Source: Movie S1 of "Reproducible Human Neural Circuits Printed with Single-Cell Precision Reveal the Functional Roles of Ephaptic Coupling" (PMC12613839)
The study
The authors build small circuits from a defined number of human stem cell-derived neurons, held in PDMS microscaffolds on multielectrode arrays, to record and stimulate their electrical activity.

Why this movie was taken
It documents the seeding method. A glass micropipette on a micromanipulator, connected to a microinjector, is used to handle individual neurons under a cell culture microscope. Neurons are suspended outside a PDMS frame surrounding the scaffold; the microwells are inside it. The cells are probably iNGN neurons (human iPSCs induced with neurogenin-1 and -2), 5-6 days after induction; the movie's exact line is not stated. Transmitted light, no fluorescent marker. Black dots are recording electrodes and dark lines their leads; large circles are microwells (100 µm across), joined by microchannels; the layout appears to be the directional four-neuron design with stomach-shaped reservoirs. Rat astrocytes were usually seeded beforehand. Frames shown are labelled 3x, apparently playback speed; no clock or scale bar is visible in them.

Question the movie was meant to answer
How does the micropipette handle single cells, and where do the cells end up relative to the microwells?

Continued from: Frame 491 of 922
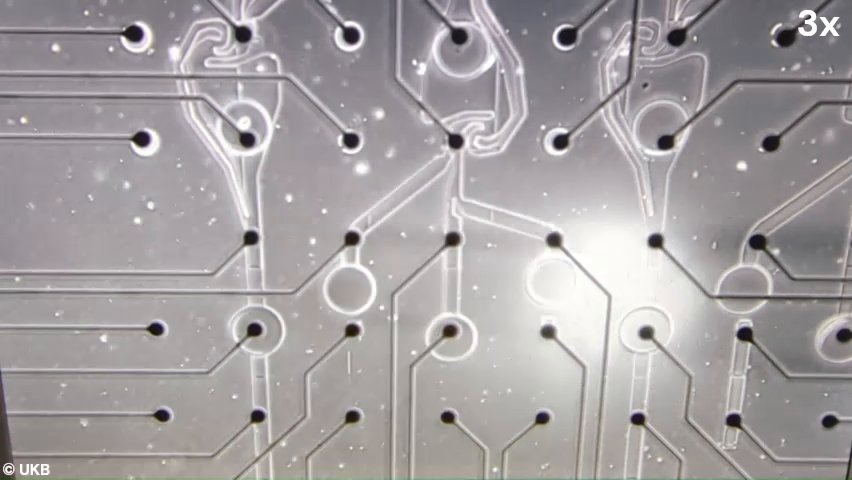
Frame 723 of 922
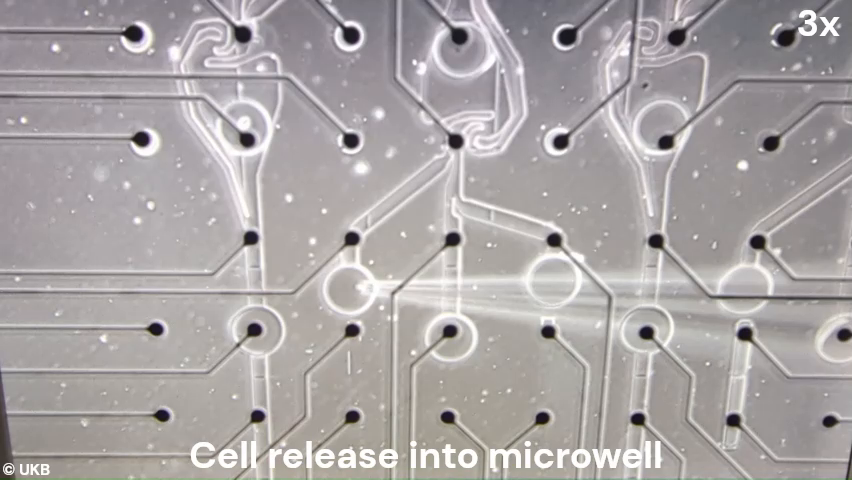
The presumed captured neuron has reached its destination and is probably being released, but delivery cannot yet be confirmed. The pipette comes down quickly until its tip sharpens just inside the rim of a well that previously looked empty, then stays nearly still. The caption, "Cell release into microwell", appears during this pause. The bright point at the opening could be refracting glass or an emerging soma, and no separate round cell lies in the well.

Holding the tip within the walls would let a gentle outflow leave the cell where it can sink and attach; a strong jet could wash it out. The settled specks and the phase-bright body in the reservoir well stay put, so any outflow is weak beyond the target.

This well has no electrode beneath it, but its short exit channel passes over one. A neuron here would therefore probably be recorded mainly from neurites that enter that channel.

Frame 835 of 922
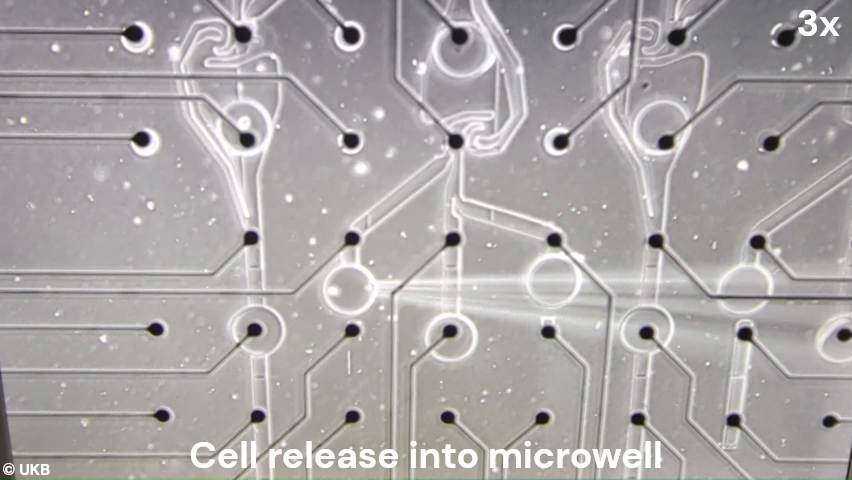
The neuron is now delivered, and its ejection is visible: after a long wait with the tip almost unmoving inside the well, a bright, elongated bulge leaves the opening at frame 823 and by 825 is a separate, phase-bright round soma. It crosses about half the well, roughly 50 µm, covering half that distance between 823 and 825, then slows and stops beside the wall opposite the pipette by 833. Fast exit followed by slowing fits a brief pulse of outflow that spends itself in the wider well. The walls would help to keep the cell in. The long wait may reflect slowly rising pressure, slight adhesion to the glass, or the operator simply holding.

The tip then draws back to the rim. Its glow looked the same just before and just after the ejection, so that bright point is probably refracting glass and not a second cell.

The neighbouring wells gain no somata, and the settled specks stay put, so the jet is weak beyond the target. The reservoir body is equally bright and roughly 1.3 times as wide as the delivered soma, including halo, which is compatible with a cell. The delivered neuron survived the trip as an intact-looking soma, but viability cannot be judged, it shows no neurites, and attachment is untested.

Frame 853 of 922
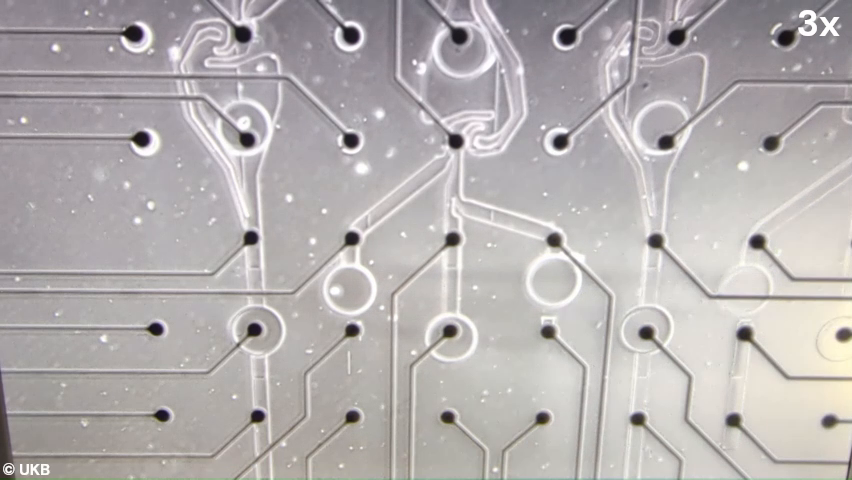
The delivered neuron now stays in its well without the pipette, leaving one visible soma there. The glass backs out along its own axis first, then loses focus as it climbs. As the tip leaves, the small, phase-bright cell slips about 5 µm, roughly a quarter of its apparent width, away from the far wall toward the well's centre, and then stops. The electrodes and the reservoir body show no such shift, so the stage did not cause it; loss of the pipette's glow may exaggerate it slightly. Weak backflow following the tip, or relaxation once outflow stopped pressing the cell to the wall, would explain it.

The bright point at the rim leaves with the tip and nothing round remains there, so it was refracting glass and a second cell left in the well is unlikely.

This small slip suggests that the neuron is not firmly attached: gravity and the walls keep it near where it landed. In other cultures, firm adhesion usually takes many minutes to hours. The cell has no resolvable neurites, and the nearby exit channel remains its likely route toward an electrode.

Late glare, probably light bent by the rising pipette, washes out distant wells, but not this one.

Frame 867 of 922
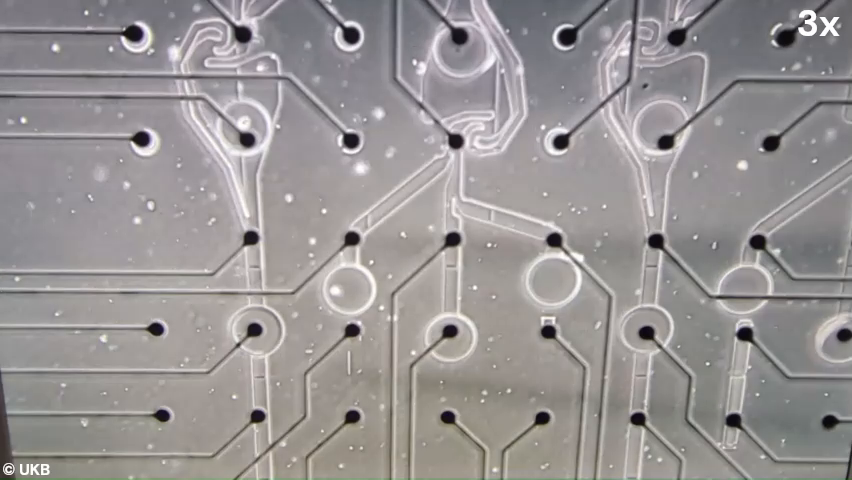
The delivered neuron keeps its place as the pipette is probably being moved away overhead: its small, phase-bright soma stays near the same wall of the target well. A patch of glare sweeps over the neighbouring wells and then disappears, while cell, specks and scaffold stay still. The glass therefore probably moves too high to stir the medium in the well, though stillness over so short a time does not show firm attachment.

With contrast restored, the neuron appears to have no partner yet. Its exit channel turns into an oblique channel that meets those from two neighbouring wells at an electrode below the central reservoir, and none of these connected wells shows a clear soma. Its neurites would have to grow along this route to meet others, so more deliveries are probably needed before a circuit can form. Flattened astrocytes could still be present unseen.

The reservoir body is also unmoved, but its channels do not visibly join the neuron's path here.

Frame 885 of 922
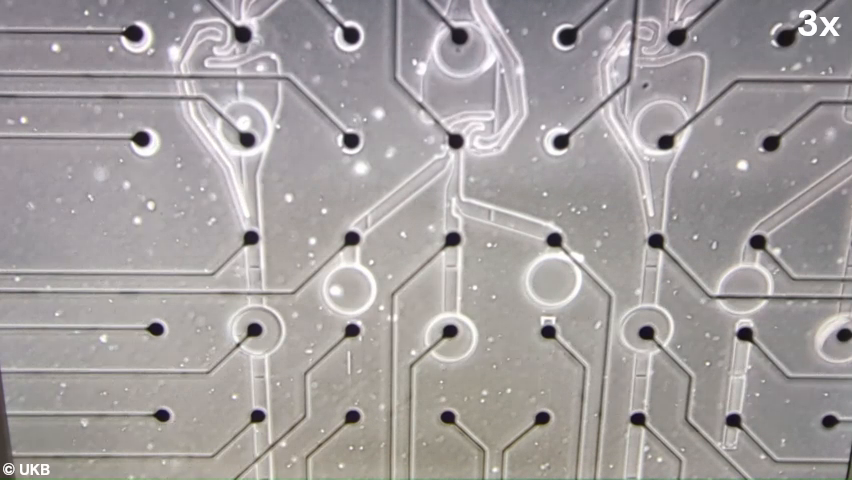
The delivered neuron does not visibly change: its soma stays round, phase-bright and beside the same wall of the target well, with no spreading, blebbing or resolvable neurite. The soft dark bands that lay across the scaffold fade, probably as the pipette's remaining shadow leaves the light path, and the cell does not drift once the glass is apparently gone. The medium in the well is therefore calm enough for the neuron to rest where it landed, but even an unattached cell would lie still here, so adhesion remains untested.

The absence of growth is expected, because neurite outgrowth in culture usually takes hours, whereas this interval probably lasts seconds. An intact outline argues against immediate gross rupture, but not against subtler membrane damage from the suction.

The connected wells still show no clear soma, and the reservoir body is unmoved, so the visible result remains one neuron delivered to one chosen well, not yet a circuit.

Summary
The system isolates single neurons from a pool and places them in wells whose channels should guide their neurites past electrodes. Times are frame numbers, because no clock is shown. At frame 1 the pipette rests beside the well later targeted, which is empty, while a reservoir well already holds a small phase-bright body. By frame 207 the pipette is among settled, rounded neurons without resolvable neurites. The tip reaches one isolated neuron at about 255; the soma sits half inside the opening at 257, fully in the mouth by 269-275, and slides up the bore at 277, leaving bare surface and undisturbed neighbours nearby. The glass rises (after 365), then the array moves beneath it (417-425), probably past the PDMS frame. The scaffold is still again by about 450, and the target well is still empty at 491. The tip enters this well at about 550 and waits. At 823 a soma leaves the tip, crosses about half the well and stops beside the opposite wall by 833. It slips back about 5 µm as the pipette withdraws (837-851), then stays put to the end without visible spreading or outgrowth.

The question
The movie largely answers the question for one cell. The pipette draws a whole neuron into its bore, carries it high above the surface and ejects it with its tip inside the chosen well. Entry into the mouth (255-277) and exit from it (823-833) are both seen directly. Only the journey between is inferred, because the soma is hidden in the glass or out of focus. Comparing 491 with 885 shows one new soma in that well, off-centre and within its walls; neighbouring wells gain none visibly. Neurons left in the pool lie on the open surface away from the wells. Suction and ejection pressures are not visible, and one delivery cannot establish success rate, viability or lasting attachment. In a robotic system using other cell types, whole-cell aspiration succeeded in about 80% of attempts [PMC2958835].

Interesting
1. A phase-bright body occupies a reservoir well before this delivery and never moves. It is about 1.3 times as wide as the delivered soma and equally bright. It could be an earlier-seeded neuron, an astrocyte or a stray cell; I am moderately sure it is a cell. Human-nuclear, neuronal and astrocyte staining would identify it and show whether the cell count is exact.

2. The tip waits in the well for about 270 frames, then the neuron leaves fast and slows within about 10 frames. Brief adhesion to glass, slowly rising pressure or an operator's pause could explain the wait; I am unsure which. Comparing coated with uncoated pipettes while logging pressure would separate them, and a membrane-integrity dye would test for damage.

3. The soma rests near a wall, away from its exit channel, in a well without an electrode beneath it, and slips slightly as the pipette leaves, so it is probably not yet attached. Its landing place could affect how soon a neurite finds the exit and where spikes are recorded. The position is clear, but the consequence is speculative. Time-lapse imaging of neurons placed at varied positions, paired with electrode recordings, would test it.

